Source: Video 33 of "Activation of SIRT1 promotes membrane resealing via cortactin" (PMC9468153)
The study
The authors injure the plasma membrane of cultured cells and isolated mouse muscle fibers with a laser, film the response, and test the roles of the deacetylase SIRT1, its activators and the actin-binding protein cortactin.

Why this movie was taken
The paper does not describe this video individually. It appears to be a membrane repair assay, probably in C2C12 mouse muscle cells for a supplementary figure. Whether these are myoblasts or myotubes, and whether they received vehicle, cytochalasin D (actin polymerization inhibitor) or NMN (SIRT1 activator), is not known. Green is most likely FM 1-43, a membrane-impermeable dye in the medium used to monitor entry into cells after injury. Single panel, confocal, 100x objective. In this assay a 1 x 1 µm spot is irradiated at 405 nm, 15 times over 20 s; images are taken every 5 s for 20 s before and 4 min after. No clock, scale bar or injury mark is visible in the frames supplied.

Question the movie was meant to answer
Does dye signal in the cells change after laser injury, and if so where, when and by how much?

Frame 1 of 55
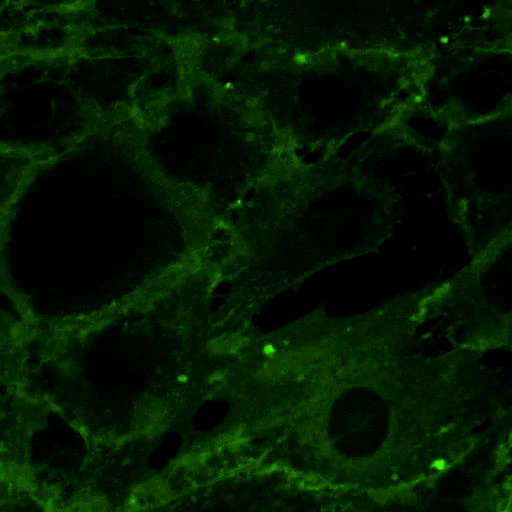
These appear to be closely packed muscle cells, probably C2C12, each bounded by a plasma membrane that keeps out calcium and the dye, presumably FM 1-43. FM 1-43 glows weakly in water and strongly once it inserts into lipid, so an intact cell should stain mainly at its surface. From other work, a laser wound lets in calcium, which drives vesicle fusion, annexin and ESCRT recruitment and actin remodelling that close the hole. Until it seals, dye enters and stains internal membranes, so the extent and duration of the rise report how well repair works. Actin, cortactin and SIRT1 are the suspected players here.

At this point, presumably before injury, no cell shows a focal burst of dye. Signal is strongest along cell borders, where neighbouring membranes meet, overlap and form thin bridges across small gaps. Scattered bright puncta are probably endocytosed dye or membrane debris. The cell below the elongated cell-free gap has diffuse staining around a sharply dark oval nucleus; this could be its surface membrane caught in the optical section, or dye already taken up. The cell above the gap is dimmer, with a faint nucleus. These uneven baselines mean that entry must be judged as change within each cell.

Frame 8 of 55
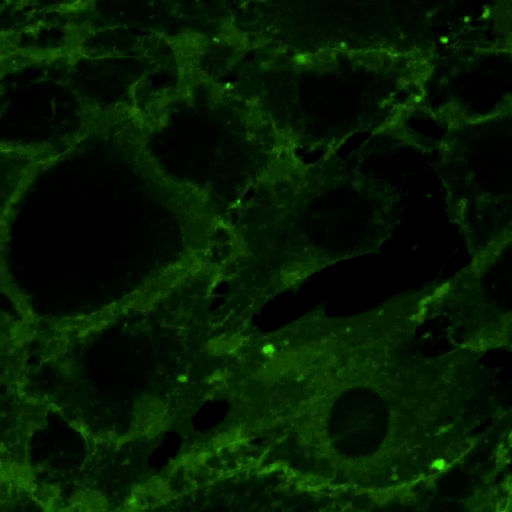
The dimmer cell bordering the gap has probably been wounded at its gap-facing margin and is taking up dye there. This margin showed no focal signal through frame 5. A small patch appears in frame 6, then grows about fivefold in area by frame 8, when its faint leading edge almost touches the near side of the nucleus. Its onset fits the end of the roughly 20 s baseline and laser exposure, although no injury mark confirms the site.

FM 1-43 entering through a breach would bind the nearest internal membranes first, which would explain a hazy patch with brighter specks. Vesicles fusing at the wound, or local membrane folding, could add to the signal; dye alone cannot separate these. Stain at the site is already about three times its baseline and still rising, with no sign yet of sealing.

The wounded edge has not retracted. On the far side of the nucleus, however, a thin, faint sheet that is probably this cell's lamella starts to dim from frame 6, while the rest of the field brightens by a few percent. A wound-triggered contraction or withdrawal of the thin margin is a guess; a local change in height would look similar. No neighbour shows a comparable focal rise.

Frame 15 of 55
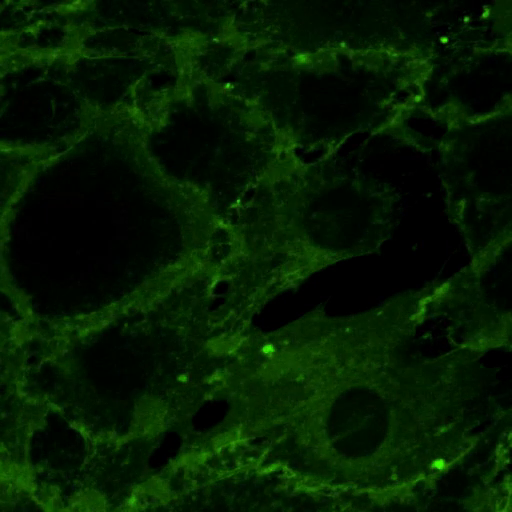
The wounded cell is still accumulating dye on its internal membranes, and the stain has spread from the gap-facing margin deeper into the cytoplasm. It lengthens along the margin, meets the near side of the nucleus by about frames 9 to 10, and then climbs the flank of the nucleus. The thin cytoplasm beyond the nucleus has not gained dye yet, so a clear gradient still points back to the breach.

The stain is mesh-like and leaves the nucleus as a clearer dark oval, which suits FM 1-43 partitioning into ER and other perinuclear membranes, although no organelle marker confirms this. The original site levels off by about frame 11, probably because membranes there are near equilibrium with entering dye. The stained region as a whole keeps rising, to about 1.7 times its baseline, without the site fading. That favours continued entry over simple redistribution of dye already inside.

The gap-side margin stays in place, without visible blebbing. The faint sheet beyond the nucleus goes on dimming, to about half its starting signal, which fits withdrawal of a thin lamella, though loss from the focal plane is possible. Neighbours brighten by only a few percent, so the leak appears confined to this cell.

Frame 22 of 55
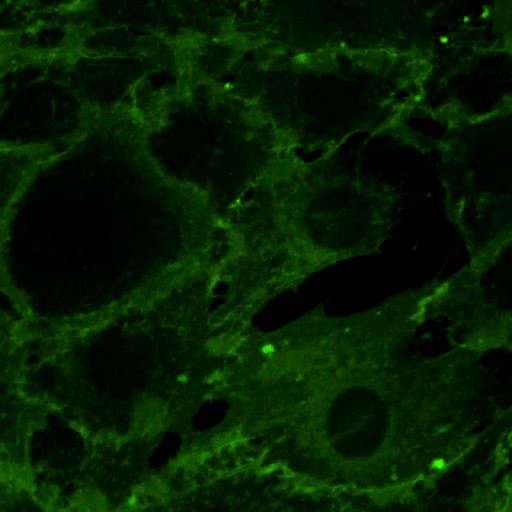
The wounded cell's dye is moving farther along its internal membranes. Stain fills in beside the nucleus and toward the border opposite the gap, while the original gap-side patch hardly brightens. The gradient back to the breach is therefore shallower, as expected if FM 1-43 is spreading through connected membranes such as the ER, but the cytoplasm beyond the nucleus is only beginning to stain.

Faint streaks across the nucleus become more distinct. These are probably nuclear envelope folds, which would take up dye because the envelope is continuous with the ER, though membrane above or below the nucleus could look similar. A thin curved line beyond the nucleus stands out from about frame 19 because the sheet around it keeps dimming; the line itself gains little. It may be the border or a retraction fibre left as a thin lamella withdrew.

The stained region has now doubled its baseline, while other cells rise only slightly, and the wound site does not fade as dye spreads away. Slow entry therefore probably continues, although trapped dye moving into the focal plane could add to the rise. The gap-side edge holds its shape and no neighbour shows a comparable gain.

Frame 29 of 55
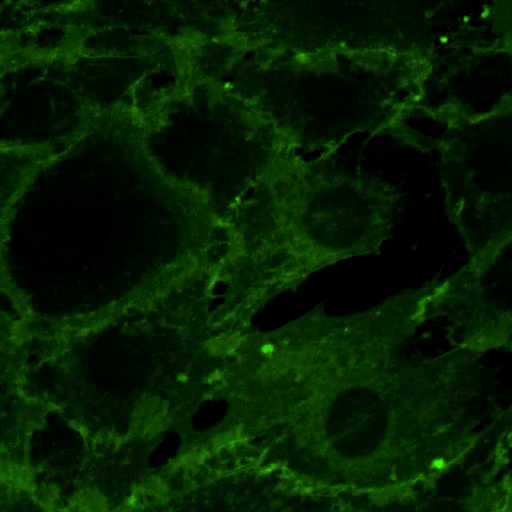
The wounded cell is still loading dye, though more slowly, and the stain now extends past the nucleus. Cytoplasm beside and beyond the nucleus brightens clearly, while the original gap-side margin barely changes. The stained region reaches about 2.3 times its baseline, against a rise of a percent or two elsewhere in this interval. A narrowing breach would slow uptake in this way; so would internal membranes approaching equilibrium with the medium. If the wound had closed completely, spreading alone should lower the stain at the entry site, and it does not fall.

The cytoplasmic mesh is more distinct. Rounded, dimmer areas stand out against it, one between the wound site and the nucleus and others toward the border opposite the gap. These are probably vacuoles or other organelles whose interiors exclude dye, outlined as surrounding membranes stain; at least one on the far side was already faintly visible before injury. The streaks across the nucleus persist, consistent with envelope folds or overlying membrane.

The cell keeps its gap-side outline and main contacts, without visible blebbing or collapse. The thin sheet beyond the nucleus has stopped dimming, and neighbouring cytoplasm shows no comparable gain.

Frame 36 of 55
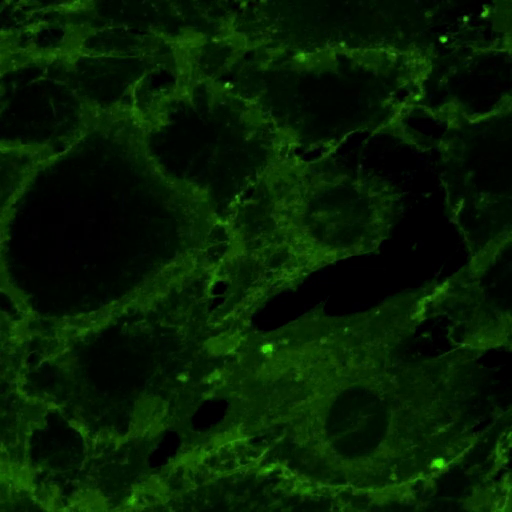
The wounded cell's uptake keeps slowing but has not stopped. Across about 35 s, if frames are 5 s apart, its stained region gains roughly 7% while the rest of the field stays almost level, and the gap-side margin where dye first appeared changes little. The clearest gain is in the thin cytoplasm beyond the nucleus, where stain rises by about a quarter as the mesh fills in. FM 1-43 is therefore still travelling through ER-like membranes to the part of the cell farthest from the wound.

The decelerating rise is compatible with a narrowing breach, or with a small persistent leak into membranes near equilibrium. Redistribution of trapped dye alone explains it less well, because the total rises while the entry site does not dim. In human myoblasts, a plateau in FM1-43 is taken as successful repair and an unabated rise as failure (PMC7432481); this cell lies between the two at this point.

The nucleus still excludes most dye, and its rim becomes slightly better defined as the cytoplasm around it stains. The cell keeps its gap-side edge and contacts, and no neighbour shows a focal rise.

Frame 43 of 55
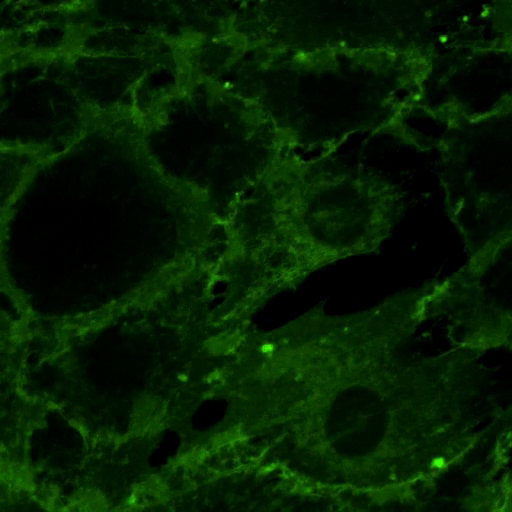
The wounded cell's dye load is levelling off, about three minutes after entry first appeared if frames are 5 s apart. The stained region gains only about 4%, less than in the interval before, while neighbouring cells do not change. What remains of the rise is mostly beyond the nucleus, where the thin cytoplasm continues to fill; the perinuclear mesh near the wound and the entry site itself are almost steady.

This slowing strengthens the case for a breach that has narrowed or closed, since brisk entry should keep raising the signal unless internal membranes are already near equilibrium with the medium. A slow leak is not excluded, and the curve cannot say whether actin, cortactin or vesicle fusion did any closing.

The thin margin beyond the nucleus, which dimmed after wounding, begins to regain signal, and the curved line there brightens. Dye arriving from the cell body could explain this, as could the lamella spreading again. The wounded cell keeps its gap-side edge and contacts, without visible blebbing, and its neighbours show no new dye entry.

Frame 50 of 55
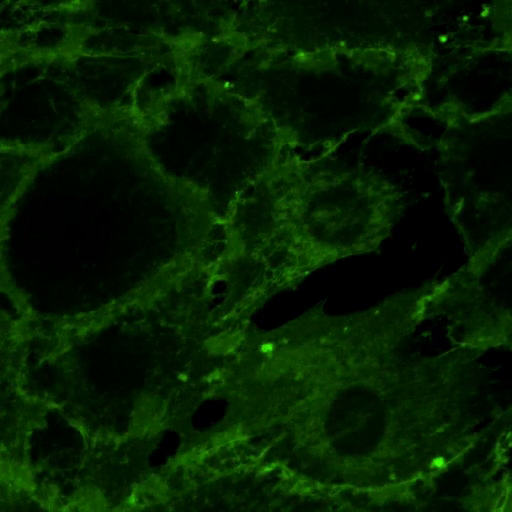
The wounded cell gains a bright punctum at its gap-facing margin, beside the place where dye first entered. It emerges over about frames 44 to 48, more than three minutes after entry began if frames are 5 s apart, and then stays. It may be a dye-loaded vesicle or a knot of membrane gathered at the wound, perhaps a repair product, but a vesicle drifting into the plane would look the same. The margin around it does not brighten, so it does not look like a fresh breach.

Elsewhere the dye load creeps up by about 4%, again mainly in the thin cytoplasm beyond the nucleus and over the nucleus, where the streaks stand out more. The perinuclear mesh looks more sharply textured as its strands stain; nothing here shows that the ER has reorganised. The near-level load favours closure or strong narrowing, with dye held in internal membranes; near-equilibrium staining, or bleaching that offsets a slow leak, could look similar.

Small loops along the border strand beside the small gaps remain visible, perhaps membrane folds or vesicles. The wounded cell keeps its contacts and gap-side edge, and no neighbour begins taking up dye.

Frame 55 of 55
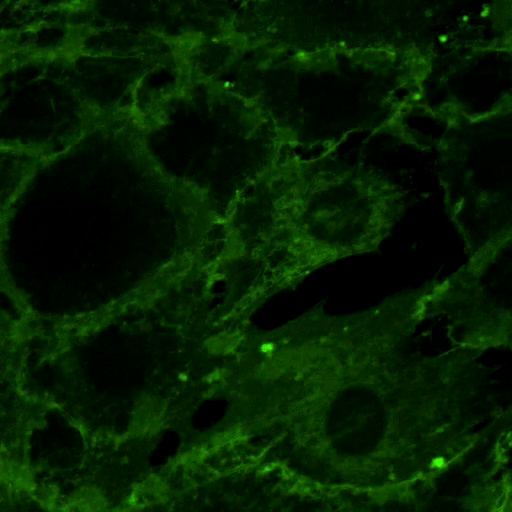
The wounded cell ends the recording with its dye load level, about four minutes after dye entry began if frames are 5 s apart. The stained region as a whole no longer rises, although the thinnest cytoplasm beyond the nucleus still gains a little. The punctum beside the entry site persists, with no new haze around it, and the small loops on the nearby border strand also remain, so they are lasting membrane structures over this period.

Overall, one cell took up dye, first at its gap-facing edge around frame 6. Stain spread inward past the nucleus, the load reached about 2.7 times its baseline, and roughly three quarters of that gain came before frame 29. Uptake then slowed gradually instead of stopping at once, and the entry site never dimmed while the far cytoplasm filled. Entry therefore probably lasted for minutes before the breach narrowed or closed, or membranes reached equilibrium through a small leak.

The gap-side outline neither bulges nor draws in. In another study, control C2C12 cells raised an outward membrane patch at the wound, while SIRT1-inhibited cells showed an inward curve (PMC6594621). Without a matched control, neither treatment nor any role for actin, cortactin or SIRT1 can be inferred here.

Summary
These muscle cells rely on the plasma membrane to exclude calcium and external dye. In other work, calcium entering a wound triggers vesicle fusion, annexin and ESCRT recruitment, and actin remodelling, which close it. Here only dye, presumably FM 1-43, is seen; it glows when it inserts into membranes.

At an assumed 5 s per frame, one cell bordering the cell-free gap stays dim until about 20 s. Any laser interval that was not filmed would shift later times equally. Dye appears at its gap-facing margin in frame 6 (about 25 s), widens by frame 8 (35 s), and meets the nucleus by frames 9 to 10 (40 to 45 s). The entry site levels off by about frame 11 (50 s), but dye goes on filling a perinuclear mesh, probably ER, and reaches the cytoplasm beyond the nucleus only after about frame 22 (105 s). The rise slows steadily and is level only by about frames 50 to 55 (245 to 270 s). The entry site does not dim as the rest fills, so dye probably kept entering for minutes while the breach narrowed or closed; membranes nearing equilibrium through a small leak could look similar. Near the end a lasting bright punctum forms beside the entry site. The gap-side edge holds, but a thin sheet beyond the nucleus dims after wounding and partly recovers.

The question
Dye signal changes clearly in one cell. Frames 1 to 5 show no focal entry, frames 6 to 8 show it beginning at the gap-side margin, frame 15 shows spread to the near side of the nucleus, and frames 29, 43 and 55 show the far side filling. The stained region rises to about 1.7 times its baseline by frame 15, 2.3 by frame 29 and 2.7 by frame 55; the entry site rises about fourfold. Other cells brighten by about 15%, mostly before frame 29, with no focal source. These values come from compressed video and are relative only. The injury site is inferred from timing and place. Without known treatment or a matched control, repair efficiency and the roles of actin, cortactin or SIRT1 cannot be judged.

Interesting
First, dye fills the cell as a slow wave: half of the final rise comes at about frames 7 to 10 near the wound but only at about frames 35 to 40 beyond the nucleus. In the paper's Video 34, whose treatment is also unknown here, stain at the wound peaks and then falls while the interior fills, as expected after early closure; here it stays high. I am fairly sure of the patterns, less of the cause. A second impermeable dye added at one or two minutes would show whether the hole is still open.

Second, the thin sheet beyond the nucleus starts to dim in frame 6 and loses more than half its signal by about frame 22, leaving a curved line. This may be a lamella withdrawing after calcium entry. Confidence is moderate for the timing, low for the cause; a cytosolic volume marker with z-stacks and a calcium reporter would test it.

Third, the cell across the gap already shows in frame 1 diffuse cytoplasmic stain around a clear nucleus, resembling the wounded cell's later state. It may have leaked and resealed earlier, or its surface membrane may lie in focus. Confidence is low. Adding a second impermeable dye of another colour would show whether it still leaks, and a z-stack would separate surface from internal stain.

